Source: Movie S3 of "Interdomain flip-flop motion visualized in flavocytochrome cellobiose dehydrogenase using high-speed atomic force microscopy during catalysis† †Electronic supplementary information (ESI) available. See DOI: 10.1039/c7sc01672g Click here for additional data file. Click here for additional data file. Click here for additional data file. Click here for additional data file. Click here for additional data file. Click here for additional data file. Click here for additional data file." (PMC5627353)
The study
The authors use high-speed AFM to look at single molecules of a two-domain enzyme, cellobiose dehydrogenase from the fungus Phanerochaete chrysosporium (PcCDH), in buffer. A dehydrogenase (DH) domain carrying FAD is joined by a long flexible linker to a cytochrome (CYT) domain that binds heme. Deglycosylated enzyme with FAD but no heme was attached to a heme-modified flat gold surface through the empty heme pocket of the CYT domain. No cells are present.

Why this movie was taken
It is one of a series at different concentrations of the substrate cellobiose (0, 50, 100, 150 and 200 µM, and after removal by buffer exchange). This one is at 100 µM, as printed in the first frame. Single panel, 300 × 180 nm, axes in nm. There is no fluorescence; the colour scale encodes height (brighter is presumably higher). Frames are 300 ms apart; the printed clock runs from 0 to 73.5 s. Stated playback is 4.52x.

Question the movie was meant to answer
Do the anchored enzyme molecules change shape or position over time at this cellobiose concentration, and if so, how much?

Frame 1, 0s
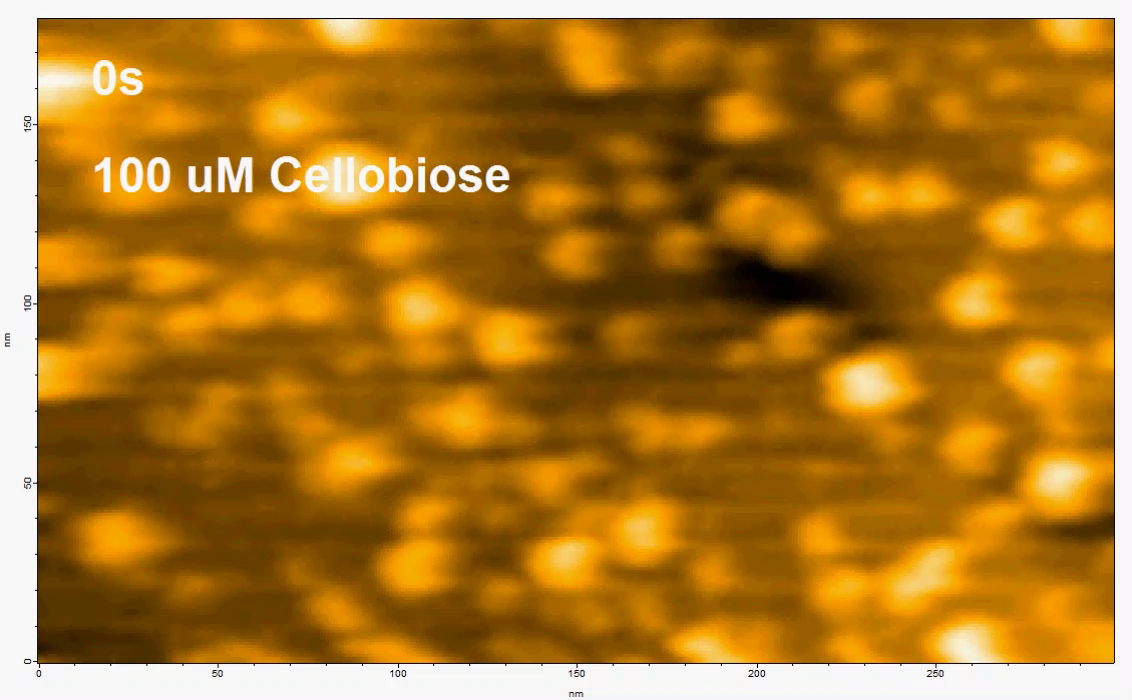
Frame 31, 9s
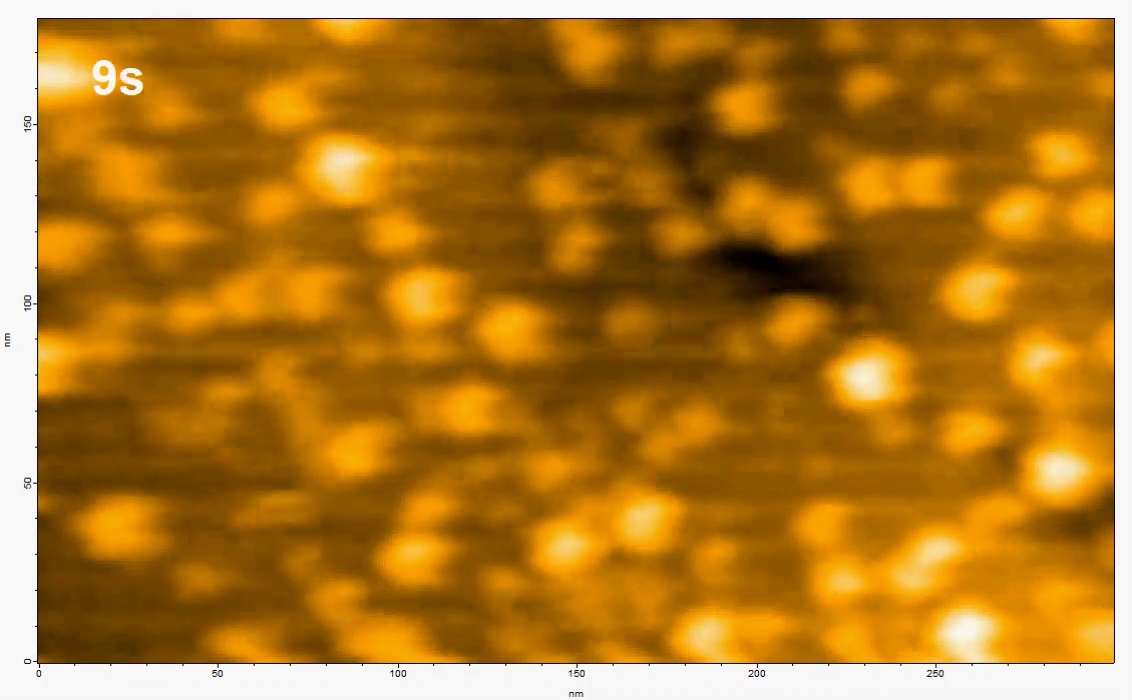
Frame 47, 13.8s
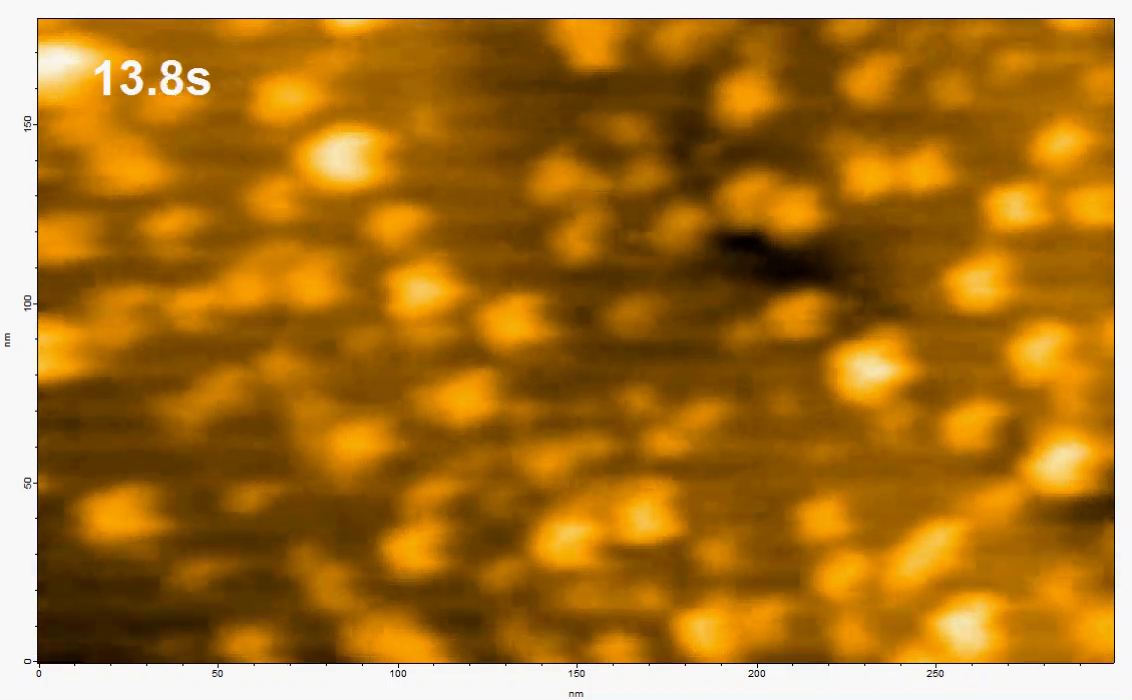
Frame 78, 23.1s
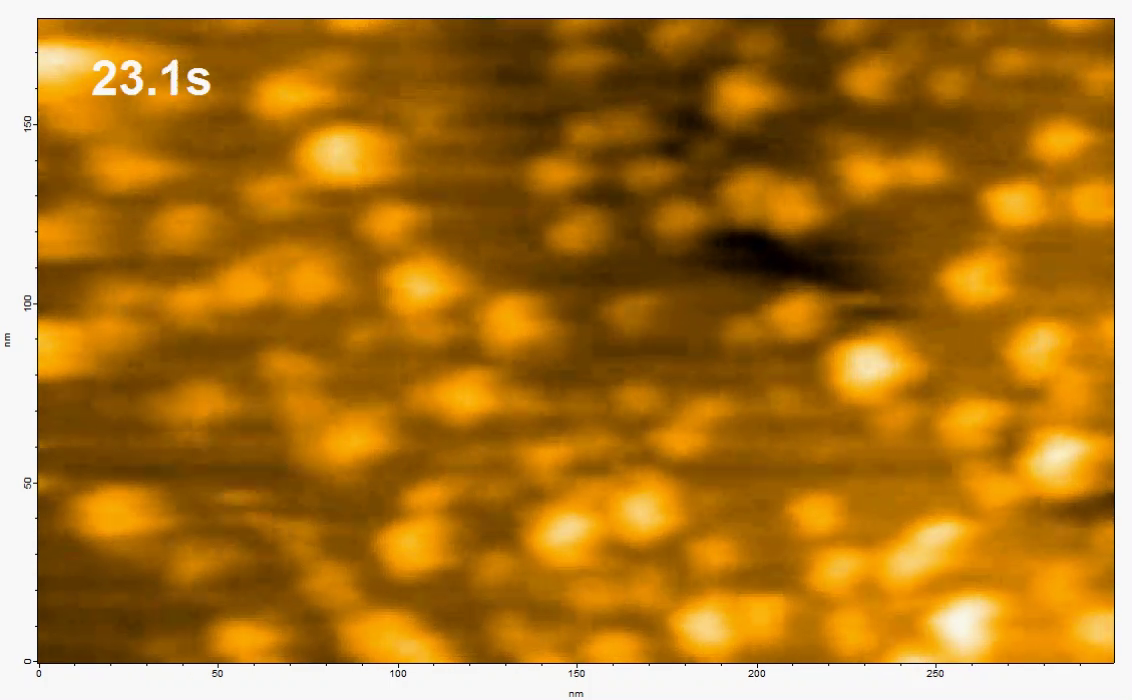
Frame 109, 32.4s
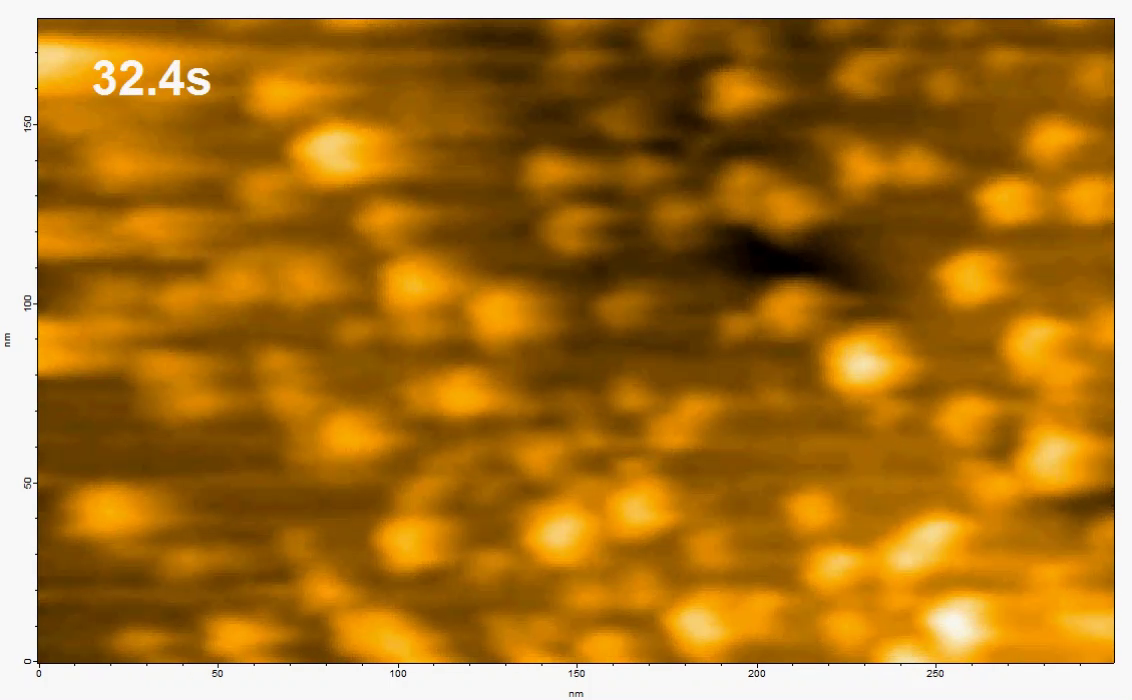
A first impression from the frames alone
Motion rises steeply, not linearly, with cellobiose and falls after buffer exchange. The analysis in the summary gives strong frame-to-frame height change over about 8, 10, 40, 171 and 236 per 10,000 image points at 0, 50, 100, 150 and 200 µM, and about 4 after exchange. The 100 µM movie sits just before the largest step, with a mobile minority and a still majority. Inference: simple saturable binding would not predict almost no effect at 50 µM followed by a large rise, so a threshold, a changing scan condition or elapsed time may contribute. The enzyme itself has no heme and no soluble acceptor is stated, so FAD may sit mostly reduced. The trigger could then be FAD reduction or product release rather than steady turnover.

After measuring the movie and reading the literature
More sugar, more moving enzymes; threshold unproven
In one movie per sugar level, almost no anchored enzyme molecules move at 0 or 50 µM and about half move at 150 and 200 µM, a jump that survives correction for image noise but coincides with a change of imaged area, so a true threshold is not shown.

Cellobiose dehydrogenase is anchored by its cytochrome domain and carries a tethered dehydrogenase domain. What cannot be tested comes first: each dose has one movie, fields change with dose, and there is no inhibitor, non-substrate sugar or redox control. Cause and mechanism are therefore open.

What is seen is motion around particular molecules, as bright rings of height change, while others stay still. The first reader's numbers reproduce: strong changes per 10,000 points are 7.6, 5.6, 39.8, 187 and 231 from 0 to 200 µM, and 1.0 after wash. Counted as molecules per window, after raising all movies to one noise level, 0/97, 1/74, 15/96, 61/115 and 43/79 are mobile, and 0/96 after wash. The same molecules recur across windows, so these are not independent. Planted motion was detected at 6 of 6 sites.

Noise matters for some measures but not for this count. The bare surface becomes about 1.9 times noisier from 0 to 200 µM and quiet again after wash. Transplanted noise lowers the frame correlation at 0 µM from 0.975 to 0.942, 60 % of the way to 0.920 at 200 µM; after matching, correlation does not fall at all between 0 and 100 µM, and still molecules at 200 µM are no worse than matched 0 µM. The 100 µM effect is the weakest: one matched window gave 0/22, four others 15/96 together.

The steep step is not an effect of noise, but it coincides with field changes. The 0 and 50 µM movies share a field, as do 150 and 200 µM, and within each pair motion does not rise. The 100 µM movie is not shown to share either. Sigmoid or hinge curves fit better in two windows, not in the third. Within the 150 µM movie the pixel measure climbs with time, the molecule count does not.

The first reader's chemical premise needs correction: the surface supplies heme, and conversion with oxygen was detected at 50 µM.

The paper reports the rise and reversal. Fig. 3b is nearly flat to 50 µM, then close to linear; Fig. S11 shows the wash. Fig. S10 shows taller molecules at 5 mM. The threshold is not discussed in the text read. What is left is a caution about the correlation measure, a plateau in counts at 150-200 µM in one shared field, and an undecided threshold.

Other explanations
(a) True threshold or cooperative response of single molecules. For: Hill or hinge beats linear and hyperbolic in the first two windows (AIC 16.3, 18.3 against 25.4, 32.3; and 17.3, 17.2 against 23.6, 32.6). Against: in the third window Hill and hinge do not beat linear (22.3, 22.9, 22.9; hyperbolic 27.1); molecules share fields and dose is tied to field. About 15 %. An earlier fit used rounded window averages that I entered by hand; it is replaced.
(b) Noise alone. Against: matched counts keep the step. Changed tip force loosening molecules is still open and would raise noise as well; tip force is not recorded per movie. About 5 %.
(c) Elapsed time or loosening. For: within the 150 µM movie strong change climbs 161, 174, 203, 212 by quarter, and the last quarter rises at 50 µM (to 8.4) and wash (to 2.2). Against: no rise by quarter at 0 or overall at 100 and 200 µM; 150 µM matched counts do not climb, 16/28, 18/32, 15/29, 12/26; wash is still, though its field is not shown to be the same. Dose order is not stated. About 5 %.
(d) FAD reduction or product release as trigger: not testable here. The premise is partly wrong: heme is supplied by the surface, and conversion with oxygen was shown at 50 µM.

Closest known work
PMC5627353 (opened; source and nearest): same movies, same rise and reversal by CC. Left as new: noise-matched molecule counts showing a plateau at 150-200 µM, the noise share of the CC fall, and the shared fields.
PMC4507011 (opened, passages): open and closed conformers coexist in solution and an inhibitor changes the ensemble. Differs: other species, ensemble scattering, no dose curve of motion.
PMC10278072 (opened, passages): linker variants indicate that cytochrome-domain mobility governs electron transfer. Differs: bulk kinetics and electrodes.
PMC7789494 (opened; the search gave no useful Km passage, not used).
PMC4676925 (not opened, abstract only): interdomain transfer modulated by pH and divalent cations.

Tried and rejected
Raw brightness differences (per-frame autoscaling). Background-normalised pixel counts alone (at 0 µM they probably count edge jitter). First noise matching with synthetic noise on CC (0.974 to 0.931 against 0.917) gave a larger noise share than transplanted noise; the latter is reported. My first view that noise exaggerates the steepness generally: rejected for molecule counts by a check. The hand-averaged fit in a check: replaced. Noise spread along rows by movers: rejected, clean and busy rows equally noisy. Averaging across stage jumps was avoided.

